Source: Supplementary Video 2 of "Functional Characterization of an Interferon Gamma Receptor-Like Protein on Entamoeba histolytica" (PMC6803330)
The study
The authors expose live trophozoites of the parasitic amoeba E. histolytica (strain HM-1:IMSS, axenic culture) to recombinant human interferon gamma (IFN-γ), and test whether the amoebae respond to this host cytokine.

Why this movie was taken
It belongs to a coverslip gradient assay of single-cell movement. Serum-free medium with IFN-γ (100 ng/ml) was injected into an agarose strip along one edge of the coverslip; trophozoites were placed in a band at the opposite edge and left to attach for 20 min. In this movie the IFN-γ source is said to lie towards the top centre of the view; a companion movie has no IFN-γ. The file has no labels, so which of the two it is was inferred from file order. Single panel, phase-contrast video microscopy according to the methods, no fluorescent marker. Frames were 2 s apart, about 4 min in all. No scale bar or clock.

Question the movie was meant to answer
How do individual trophozoites move when an IFN-γ source is present, and does their movement have any relation to its position?

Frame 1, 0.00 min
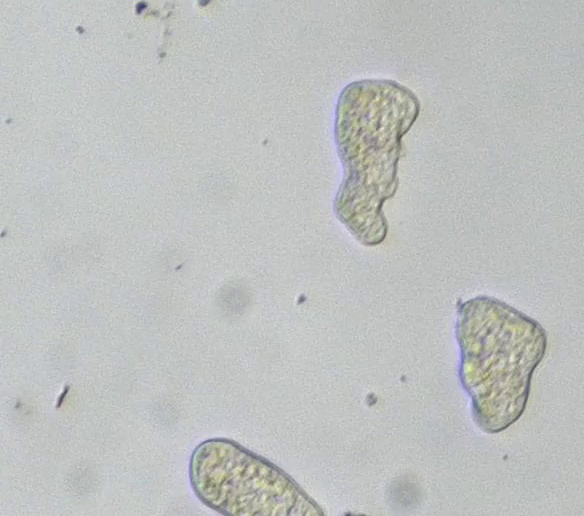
Three Entamoeba histolytica trophozoites are attached to the glass and polarised, their bodies shaped by a contractile actomyosin cortex around a fluid, granular endoplasm packed with vesicles and vacuoles, which give the coarse texture seen here. In other work, this amoeba moves largely by blebbing: myosin II contraction raises internal pressure, membrane detaches from the cortex at a weak spot, cytoplasm surges in, and actin reassembles beneath the new bulge. Sustained in one place, this yields a single leading pseudopod and a contracting rear, the uroid.

The experiment asks whether a host cytokine, IFN-γ, which immune cells use to activate macrophages, can bias where those protrusions form. If this is the IFN-γ movie, the source lies beyond the upper edge.

The uppermost cell is elongated, with a broad end toward the presumed source, a paler, granule-poor lobe on its flank that is probably a recent protrusion, and a narrow, indented opposite end that could be a uroid. A second cell is compact and wedge-shaped; a third, partly out of view, is a smooth cylinder with one blunt end, typical of monopodial crawling. None is rounded up, so all look motile, but a single frame cannot establish direction or any response to IFN-γ.

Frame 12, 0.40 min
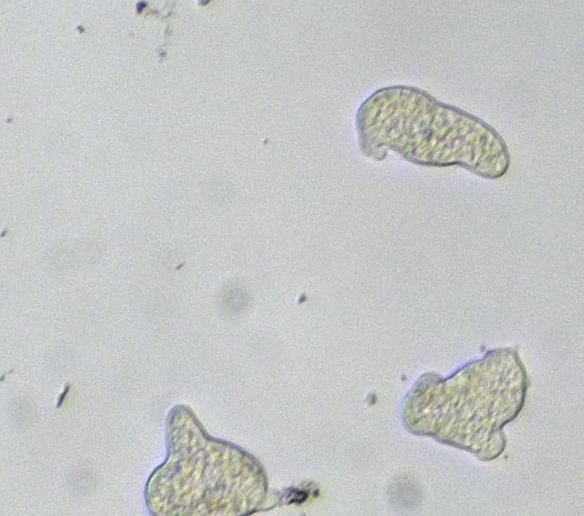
The trophozoites steer by replacing one pressure-driven front with another, and none holds a steady course toward the presumed IFN-γ source. In the uppermost cell, the flank lobe becomes the new front: granular endoplasm streams into it and the cell swings sideways, then slightly away from the source. Its opposite end shrinks to a wrinkled, granule-poor stub, confirming it as the uroid, where myosin II contraction probably squeezes cytoplasm forward.

The second cell bulges from its flank within about 4 s, and granules fill the bulge soon after. This fits blebbing: membrane and clear cytoplasm first, then endoplasm. Its old upper end is drawn in as the body shifts away from the source, and further lobes then appear on different sides, so no front dominates.

The third cell tows debris on a thin tail, probably its uroid. A clear bleb emerges toward the source and fills into a narrow pseudopod, but one such event among several directions is not evidence of attraction.

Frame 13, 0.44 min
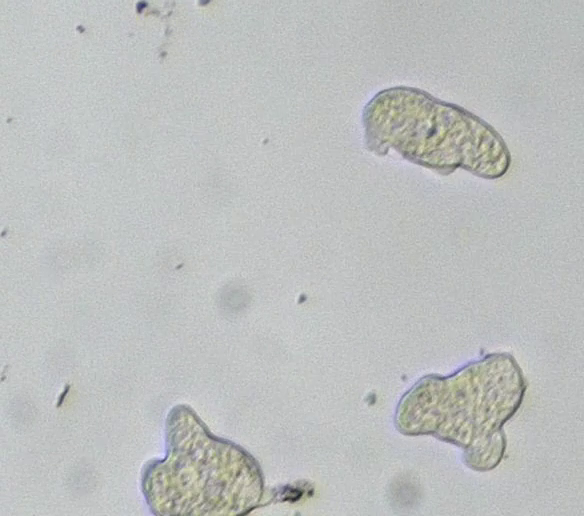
Within about two seconds, cytoplasm in the second trophozoite is being pushed into two competing fronts. The lobe facing away from the presumed source swells into a rounded, still granule-poor bulge, while granules have filled the clear cap on the sideways lobe, which edges outward. The cell's end nearest the source draws in slightly. Clear fluid entering before granules again fits blebbing, and a faint boundary across the base of the swelling lobe may be cortex left behind when the membrane detached, though unlabelled images cannot confirm it.

In the uppermost cell the uroid end pulls forward while the leading tip hardly advances, so the body shortens and a small clear bleb appears on its flank. Probably, rear contraction raises pressure faster than the front yields, and the cortex gives way elsewhere.

The third cell's pseudopod toward the source stalls as a side lobe bulges and its rear draws in, weakening any reading of that pseudopod as attraction.

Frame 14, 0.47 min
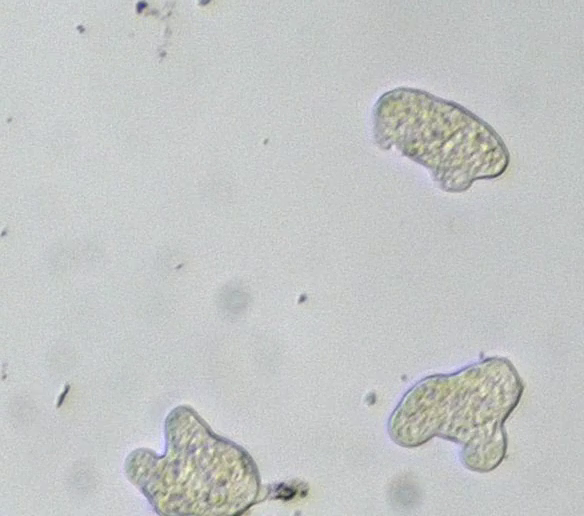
The trophozoites are redirecting cytoplasm into their newest protrusions while older fronts stall. In the uppermost cell, the small clear flank bleb has grown within about 2 s into a broad lobe facing away from the presumed IFN-γ source, and granules are already entering it. The uroid end keeps pulling in and the former leading tip stays put, supporting the earlier idea that rear contraction drives fluid out wherever the cortex yields.

In the second cell, the competition shifts. The lobe facing away stops advancing while granules fill it, probably because actin has rebuilt a cortex beneath its membrane, and the sideways lobe lengthens instead as the end nearest the source draws in slightly.

The third cell's side lobe shoots out into a blunt finger, while its pseudopod toward the source remains stalled. Its rear moves in the same sideways direction, towing the debris. No new protrusion here favours the source, though 2 s cannot test for a bias.

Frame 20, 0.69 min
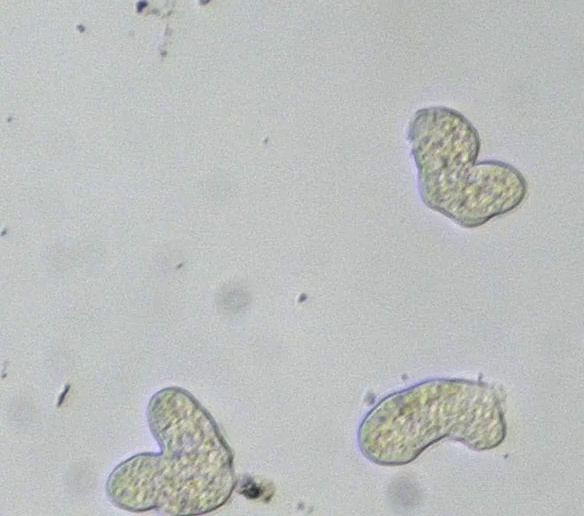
The trophozoites are turning side protrusions into main fronts by moving endoplasm into them and withdrawing from older ones. In the uppermost cell, the bleb pointing away from the presumed IFN-γ source lengthens and fills, then buds a clearer bleb from its side that granules enter within about 4 s. That second bleb becomes a broad sideways pseudopod as the former tip retracts, so each new front grows from the last and the path zigzags. A clear rim then bulges along the pseudopod's base, probably the next bleb.

The second cell resolves its competition: the sideways lobe advances while the lobe facing away and the end nearest the source shrink, leaving one front and a rough rear that is probably a new uroid.

The third cell still supports two fronts. Its pseudopod toward the source resumes advancing, so the earlier stall was only a pause, while the side lobe widens and the rear tows debris. Three cells in three directions show no shared bias.

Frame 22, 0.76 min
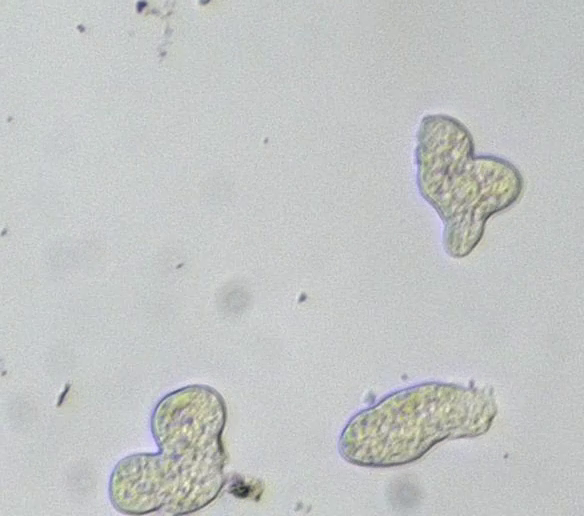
The trophozoites keep switching fronts, with the second now committed to one. In the uppermost cell, the clear rim noted earlier proves to be the next bleb: within 2 s it protrudes as a small cap, and by 4 s it is a narrow finger pointing away from the presumed IFN-γ source, with sparse granules entering. The sideways pseudopod stops and draws back slightly as the end nearest the source shrinks, probably because contraction there feeds cytoplasm into the newly weakened cortex.

The second cell absorbs its remaining lobe facing away and straightens as its single front advances sideways. Its rear narrows to a pale, ragged end carrying attached particles along, strengthening the uroid reading.

In the third cell, the pseudopod toward the source swells mainly sideways in the last 2 s, gaining little toward the source, while the side lobe stalls and the debris-bearing rear pulls in. The cells still share no direction.

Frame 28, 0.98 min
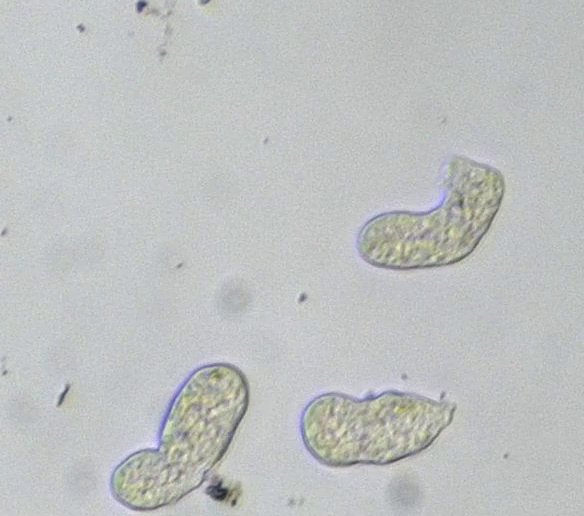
The trophozoites are advancing by pause and burst. The second cell shows one bleb cycle at its leading end: its front stalls for about 4 s while its rear pulls in, then a pale, granule-poor cap appears. Within 2 s the cap is a necked bulge that granules are already entering, with a faint line across its base, perhaps the old cortex. That line then fades as the neck widens and endoplasm makes the bulge the new broad front. Rear contraction probably builds the pressure that bursts through the front, so this cell keeps its course by blebbing repeatedly at one end.

In the uppermost cell, the finger fills, widens and bends sideways. The former sideways pseudopod is absorbed, and the end nearest the presumed source becomes a ragged, paler uroid.

The third cell's pseudopod toward the source lengthens, mostly in the last 4 s, while its side lobe stalls and its rear drags debris along. Two cells now head the same sideways way, but only the third gains toward the source.

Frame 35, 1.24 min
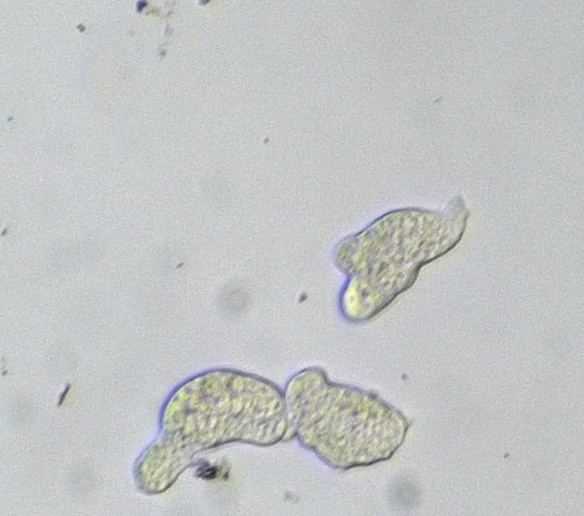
Two trophozoites collide front to front, and each then keeps expanding beside the junction rather than across it. The third cell bends its leading pseudopod away from the presumed IFN-γ source, toward the second cell, before they touch, so its earlier gain toward the source was not a sustained course. Its old side lobe narrows and draws in, now acting as the rear. The second cell's front stalls while its rear shortens, then a granule-poor cap appears at its front corner at 1.09 min. By about 1.16 min that cap has filled and meets the third cell's front. A second small bleb lower on the same front vanishes within about 4 s as the junction broadens over it, while the first keeps swelling on its free side. The neighbour may block expansion where the cells press together, but the surviving outlet opened before contact, so contact did not choose it. A distinct boundary persists, so there is no sign of fusion. Chance or an attractant could explain the meeting.

The uppermost cell turns away from the source by growing a corner bud into a front. That front's filled tip then brightens, probably because it lifts off the glass, while a sideways bleb emerges from its flank and the pale uroid trails.

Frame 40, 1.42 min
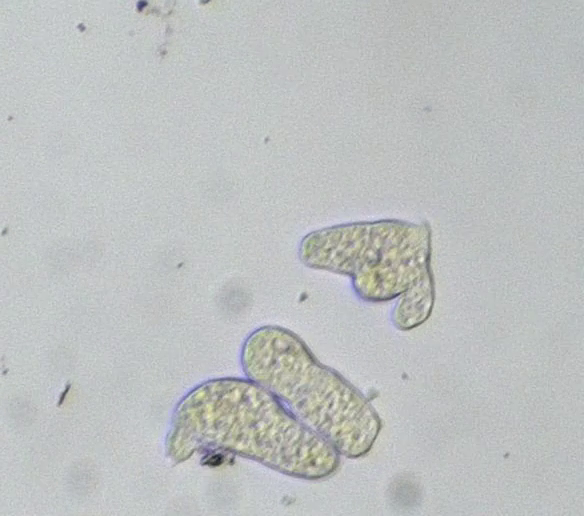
The colliding trophozoites resolve their contact by sliding past each other, each continuing where its neighbour leaves room. The second cell's free-edge bulge becomes its front, filling with granules and advancing alongside the third cell as the body straightens into a single-fronted cylinder. The third cell pushes out around the opposite end of the junction, while its old side lobe shrinks to a ragged stub, probably a uroid. A narrow gap opens between them, so adhesion is at most partial, and neither fusion nor ingestion is visible. The second cell now gains obliquely toward the presumed IFN-γ source, but deflection by its neighbour could explain this.

The uppermost cell's sideways bleb becomes its main front as the lobe facing away shrinks. That lobe's bright tip never advances and loses its brightness by 1.42 min as the lobe is drawn in, fitting a tip raised off the glass rather than a spreading front. A pale bud near the uroid grows into a granule-filled finger facing away, showing that even rear cortex can yield to pressure.

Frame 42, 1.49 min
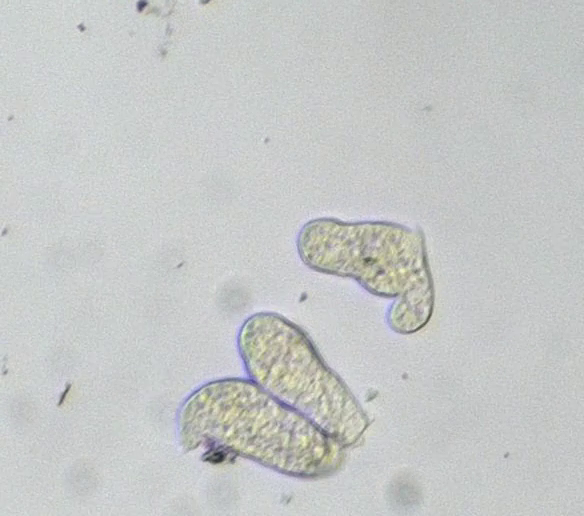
The trophozoites are emptying their rears into fronts already chosen. The second cell shows this most clearly: over about 4 s its front widens and advances toward the presumed IFN-γ source, while its rear narrows into a pale, granule-poor end with ragged corners, a newly distinct uroid. Myosin II contraction there probably drives endoplasm forward, leaving wrinkled cortex behind.

The third cell draws in its ragged stub as its opposite end edges into the space that the second cell's rear is vacating. A pale, granule-poor rim, slightly out of focus, swells beyond a dark line across this tip, probably the start of a bleb lifting off the old cortex. The gap between the cells narrows to a thin line, so the separation noted earlier was only partial and brief.

The uppermost cell's sideways front hardly lengthens but swells into a rounded club, bulging toward the source, as the old lobe facing away is absorbed. The finger near its uroid enlarges slightly, so this cell still has two outlets. Two cells expand toward the source here while the third heads obliquely away, too brief and mixed to show attraction.

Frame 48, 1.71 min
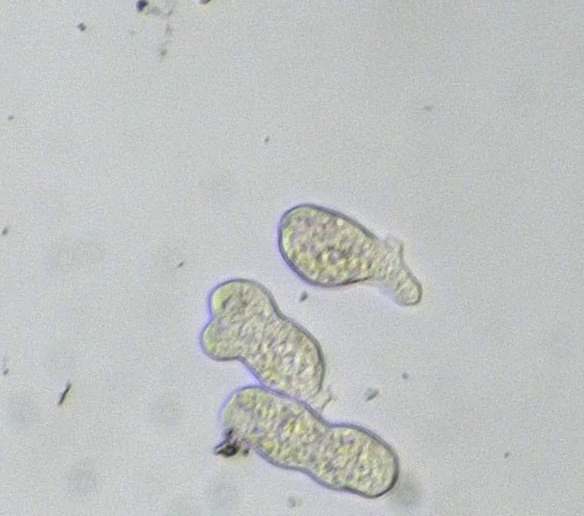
The trophozoites turn new blebs into fronts, and the third shows the sequence most clearly. The pale rim at its end beside the second cell's rear swells into a granule-poor bulge, with a curved line across its base that is probably the old cortex. Granules enter within about 4 s, then the line disappears as the neck widens into a broad front heading obliquely away from the presumed IFN-γ source.

The second cell first advances toward the source, but its tip narrows and a sideways lobe emerges, forking the front. A clear cap then swells into the cleft from the lobe nearer the source, while the uroid shrinks to a ragged stub. Contact between the two cells shortens as they slide apart.

The uppermost cell resolves its two outlets: the finger empties into the tail while the body rounds up behind one front, moving sideways and slightly toward the source. The cells still share no common course.

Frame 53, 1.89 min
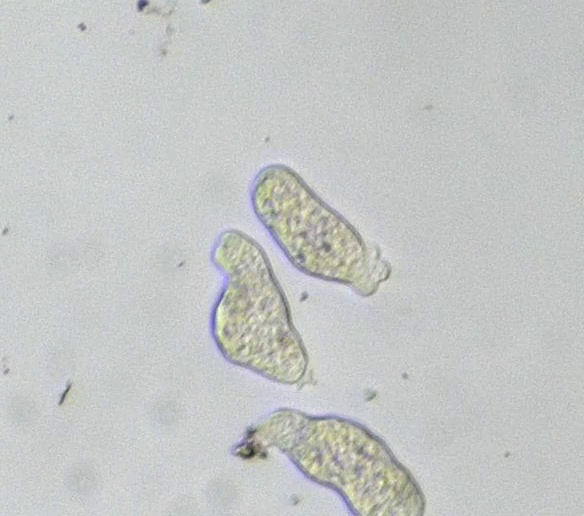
The trophozoites separate and settle into single fronts, two heading obliquely toward the presumed IFN-γ source and one away. In the second cell, granules fill the clear cap in the cleft within about 2 s, merging the forked lobes. A narrow pseudopod then grows toward the source from one corner, and a granule-poor bulge appears on its side, so pressure is again finding a new outlet. Its contact with the third cell parts at about 1.82 min without visible strands, arguing against strong adhesion.

The uppermost cell replaces its sideways front with a corner bud that widens as endoplasm fills it. Its tail shortens into a knobbly uroid, probably as contraction returns cytoplasm forward.

The third cell advances out of view away from the source, while its debris-bearing end narrows and loses granules, leaving a faint border with the endoplasm. Two cells now share a heading, but the third's opposite course and their earlier turns leave attraction unproven.

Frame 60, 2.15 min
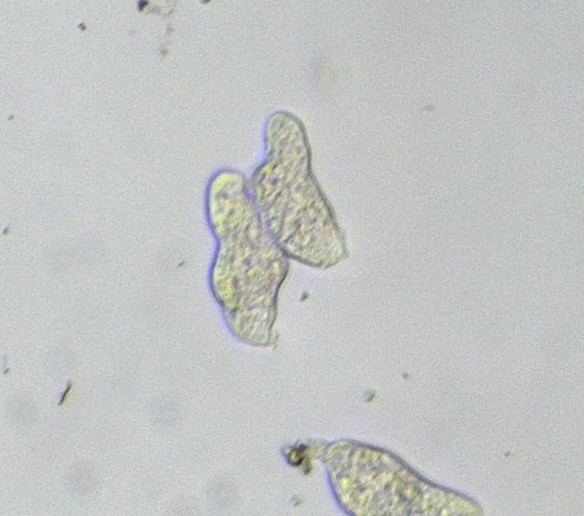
Two trophozoites are now advancing together toward the presumed IFN-γ source, each by switching to a new front. The second cell's side bulge first swells with its whole leading end, which spreads sideways until it touches the uppermost cell at about 1.96 min. By 2.04 min a clear bleb has emerged beside the contact, pointing toward the source. Granules fill it within about 4 s, and it becomes the main front while the bright old bulge flattens into the flank.

The uppermost cell likewise replaces its oblique front with a corner bud that lengthens into a narrow pseudopod, as its knobbly uroid is drawn in. The bud appears on the side away from the neighbour, so contact could be guiding both cells; their boundary stays distinct.

The third cell's pale uroid thins to a debris-bearing stalk as endoplasm moves forward, and its front bends sideways. This is the strongest shared heading toward the source so far, but contacting cells are not independent evidence of attraction.

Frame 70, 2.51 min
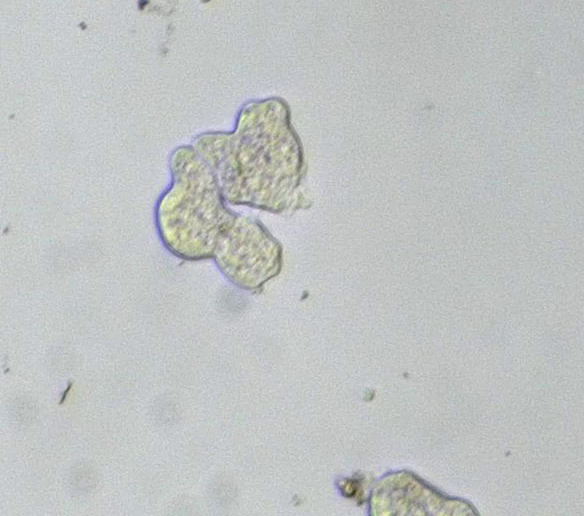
The two touching trophozoites keep edging toward the presumed IFN-γ source, but they now appear to steer around each other. By 2.25 min the uppermost cell has spread a side lobe over the second cell's tip, and that tip stalls. By 2.33 min the second cell has opened a new outlet on its free flank, as a pale, necked bleb pointing sideways. Pressure probably broke through where the neighbour did not block it. Granules fill the bleb by 2.40 min, and the rear shrinks as endoplasm passes through a persistent waist, perhaps the old cortex around the breach. The new front then curves back toward the source and sends out a finger.

The uppermost cell absorbs its side lobe and turns a tip bleb into its front, then bulges again beside the second cell, while its rear wrinkles into a ragged uroid. A gap opens between their rears, so contact remains reversible.

The third cell continues away from the source, its debris-bearing stalk shortening. The pair's shared heading therefore remains weak evidence of attraction.

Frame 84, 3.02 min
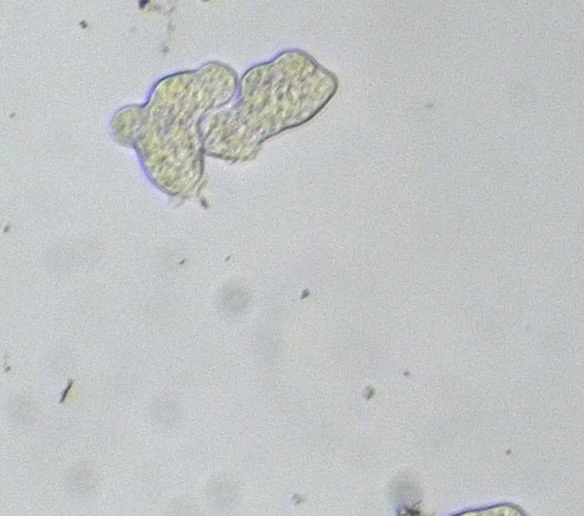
The two touching trophozoites make their clearest gain yet toward the presumed IFN-γ source, then begin to turn aside. In the second cell, contraction probably drives endoplasm through the waist: by 2.69 min the rear lobe has emptied and the waist is gone, leaving one cylinder with a pale uroid. A clear cap then appears at its tip (2.76 min) and fills with granules by 2.84 min. That front bends sideways across its neighbour's rear, and by 3.02 min a necked bleb has opened on the opposite flank. Its uroid becomes ragged, with short strands and an attached particle.

The uppermost cell first bulges beside its neighbour, then abandons that side for a clear bleb at its free corner. Granules fill it within about 4 s, and the body stretches obliquely behind it, the rear still touching the second cell.

The third cell keeps leaving the view away from the source, towing its debris. The pair's progress fits attraction, but also persistence and mutual deflection.

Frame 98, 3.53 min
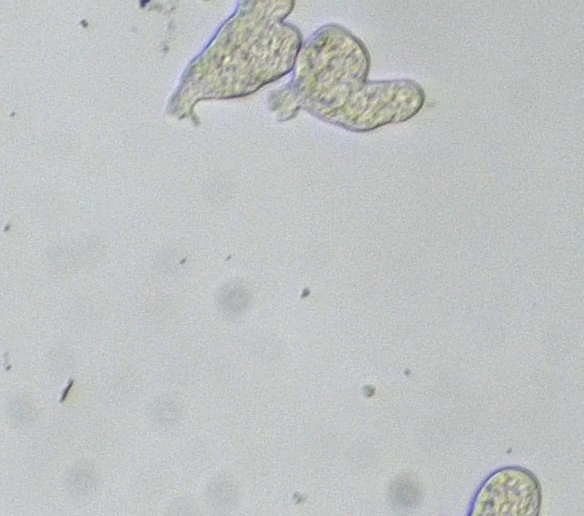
The trophozoites part their headings again as new fronts take over. In the second cell, the front beside its neighbour lengthens while the flank bleb loses its neck and merges into the trailing end by about 3.20 min, so that outlet is abandoned. The front then bends over the uppermost cell, until a bud opens toward the presumed IFN-γ source (3.45 min) and carries the cell out of view, stretched from a pointed uroid.

The uppermost cell turns sideways: a necked bleb at its tip (3.09 min) fills with granules and widens into the front. A dark slit inside moves forward faster than the rear, probably carried by streaming endoplasm. A lobe then bulges toward the source beside the neighbour while a sideways finger emerges, and the uroid shrinks to a pale knob.

The third cell reverses without ever leaving view completely. A smooth end, probably its new front, already rises toward the source by 3.09 min while the debris-bearing end is still visible; it draws back slightly near 3.4 min, then advances strongly by 3.53 min. Two cells gain toward the source, but such reversals also fit random turning.

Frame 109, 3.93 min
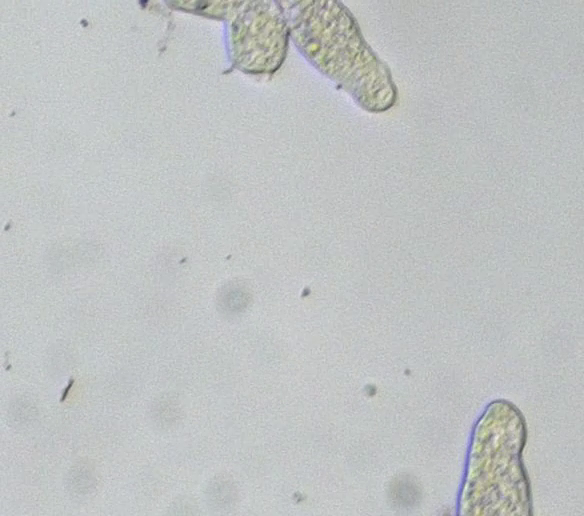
All three trophozoites now advance toward the presumed IFN-γ source. The uppermost cell settles its two outlets: its source-facing lobe lengthens out of view while the sideways finger stalls, empties and narrows between 3.71 and 3.85 min. This recent front thus becomes the trailing end, and the old uroid shrinks to a point on the flank marked by a particle. Polarity probably follows wherever contraction and weak cortex lie, so any part can become the rear.

The second cell pulls in its pointed uroid, which rounds up with short strands still attached. By 3.93 min a lobe, apparently its own, reaches sideways away from its neighbour.

The third cell's smooth end is confirmed as its front: it pauses from about 3.60 to 3.71 min, then a pale, narrower cap bursts toward the source, fills with granules and widens.

The third cell is not touching the pair, so this agreement is less easily explained by contact. Still, three cells with repeated earlier reversals cannot establish attraction without the control.

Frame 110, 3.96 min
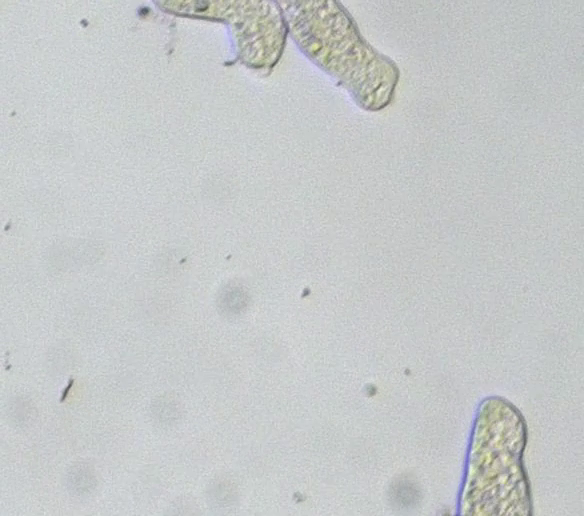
The trophozoites are still redirecting cytoplasm, and the uppermost cell's trailing end now gives way instead of simply emptying. Within 2 s a pale, granule-poor shoulder bulges from its flank, on the side away from its neighbour, while the tip hardly retracts. Contraction has probably raised pressure where this cortex is weak, so the end I called trailing may yet become an outlet again. The tip also shows a dark crease, perhaps a fold in the surface or a displaced vacuole.

The second cell confirms the sideways lobe as its own: the lobe lengthens and thickens, already granule-filled, as the rounded rear narrows and draws in with its strands trailing. The dark body within the lobe's outline lies where debris rested on the glass, so the lobe has probably crept over it or picked it up, and a second particle shifts as the lobe's tip reaches it. This fits endoplasm being squeezed from uroid to lobe, and turns part of its advance sideways.

The third cell's cap widens and gains only slightly toward the presumed IFN-γ source. The agreement in heading noted just before is therefore already loosening, which fits frequent reorientation better than sustained attraction, though 2 s cannot decide it.

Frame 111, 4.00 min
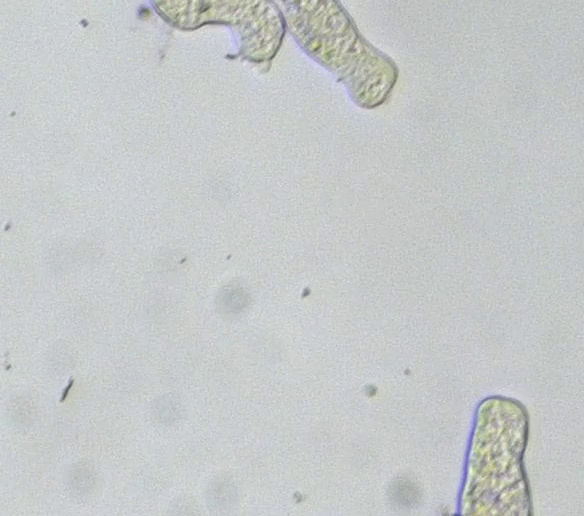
The trophozoites are mostly redistributing cytoplasm within existing protrusions rather than advancing. The second cell's sideways lobe swells across its free edge, away from the presumed IFN-γ source, while its rounded rear draws in a little further and leaves pale, ragged material at its tip. Endoplasm is probably still being squeezed from the uroid into the lobe, with wrinkled membrane collecting behind.

In the uppermost cell, the pale shoulder stops growing and the trailing tip retracts slightly, which weakens my suggestion that this end was becoming an outlet again. Probably cortex reassembled beneath the bulge before it could become a front. The tip's dark crease is no longer distinct, so it was not a lasting structure.

The third cell's cap broadens and flattens with hardly any gain toward the source, as granules spread close to its edge. This looks like the filling phase after a bleb, a pause that reveals nothing about attraction.

